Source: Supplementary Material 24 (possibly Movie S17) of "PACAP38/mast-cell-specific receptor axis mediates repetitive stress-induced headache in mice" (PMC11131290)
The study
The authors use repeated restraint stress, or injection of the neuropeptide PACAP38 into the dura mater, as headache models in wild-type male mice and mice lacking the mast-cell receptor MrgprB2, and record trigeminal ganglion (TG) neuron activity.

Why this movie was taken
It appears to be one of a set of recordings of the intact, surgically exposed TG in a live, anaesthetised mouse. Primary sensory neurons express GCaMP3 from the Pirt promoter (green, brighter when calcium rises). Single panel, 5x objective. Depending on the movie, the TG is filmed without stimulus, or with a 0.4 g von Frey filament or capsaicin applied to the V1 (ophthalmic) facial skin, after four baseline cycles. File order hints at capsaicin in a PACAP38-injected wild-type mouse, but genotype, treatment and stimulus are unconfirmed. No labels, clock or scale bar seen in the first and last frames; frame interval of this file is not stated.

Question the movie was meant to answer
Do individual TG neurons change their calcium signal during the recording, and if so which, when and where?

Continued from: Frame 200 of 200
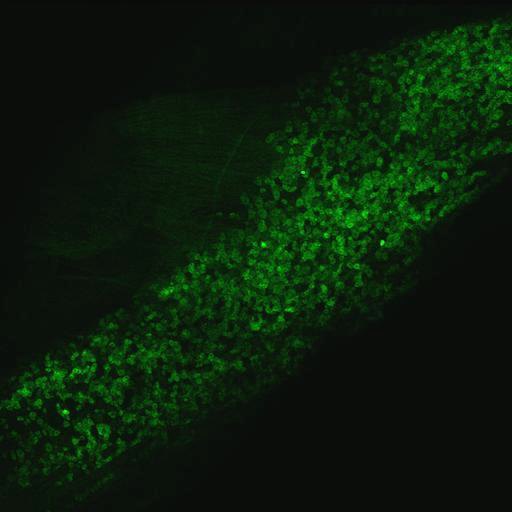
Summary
The trigeminal ganglion houses the somata of pseudounipolar neurons serving the face and dura. Spikes invading a soma probably open voltage-gated calcium channels, so GCaMP3 brightens until pumps and buffers clear the calcium. Many hundreds of neurons are visible, most staying near rest throughout.

About 100 sites brighten sharply at least once, scattered over both halves. Some 70 do so twice or more, and roughly 40 sites with five or more episodes supply nearly four-fifths of the onsets, so the same small set of neurons fires again and again. Onsets fall from about 3 per frame in the first 60 frames to about 1.4 in the last 25. Some signals last one sample, others tens of frames. A few bright cells change slowly: two fibre-side cells rise and fade at different times, the rest of that group fades at 188–200, and the mid-ganglion cell, at the recording's ceiling for much of the movie, weakens after about 126. The tissue shifts at 30–31, 54, 84–85, 125–126 and 164–165, and grouped brightening then is partly focus. The frame interval is unknown, so durations cannot be given in seconds.

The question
Largely answered for which, when and where. Individual neurons do change calcium. Clear examples are the narrow-end cell lit at 9–20, 40–52, 72–79 and 104–111; the far-wide-end cell lit at 121 and gone by 123; and the soma touching the mid-ganglion bright cell, with at least eight episodes from the opening frames to 185. Away from tissue shifts, no frame holds more simultaneous onsets than independent firing would give, and no territory is singled out, although V1 is not marked.

This is probably a recording without stimulus. Two companion movies carrying a capsaicin label are only 15 frames long, and in both far more cells brighten on the first labelled frame (frame 5) than on any earlier one, although movement may contribute. This movie is 200 frames, has no label and shows no such step, like two other unlabelled 200-frame companions. By the same measure those two show about 120–140 onsets against about 475 here, so this ganglion is unusually active. Whether PACAP38, sensitisation or surgery is the cause cannot be told, because genotype and treatment are unconfirmed. Two supplementary files contain identical frames, so file order is a weak guide.

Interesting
Repeated firing by a small set of neurons dominates. The fibre-side soma bright at 200 has fired in many episodes since 28. I am confident of the recurrence, less of its cause. In isolated ganglia, spontaneous activity largely diminishes by adulthood [PMC9522796], whereas in dorsal root ganglia it can appear within minutes of cutting a neighbouring nerve [PMC6529466]. Peripheral drive, sensitisation and surgery are therefore all possible. Lidocaine on the peripheral nerve, in treated and untreated mice, would test this.

Adjacent cells brighten together at 125–126, exactly when the tissue there shifts. The patch then fades by 134 and is probably a real transient, while the smaller cell stays level to 200 and may simply have come into focus. Vessel movement has preceded clustered firing in injured dorsal root ganglia [PMC12140901], so movement could also trigger firing. Confidence is low, with one event; a calcium-insensitive reference fluorophore and a vessel dye would separate these.

A few neurons hold high calcium for long periods and then lose it. Sustained firing that subsides is possible, as is surgical damage; I am moderately sure the declines are real. Simultaneous electrical recording and a cell-death dye would help distinguish them.

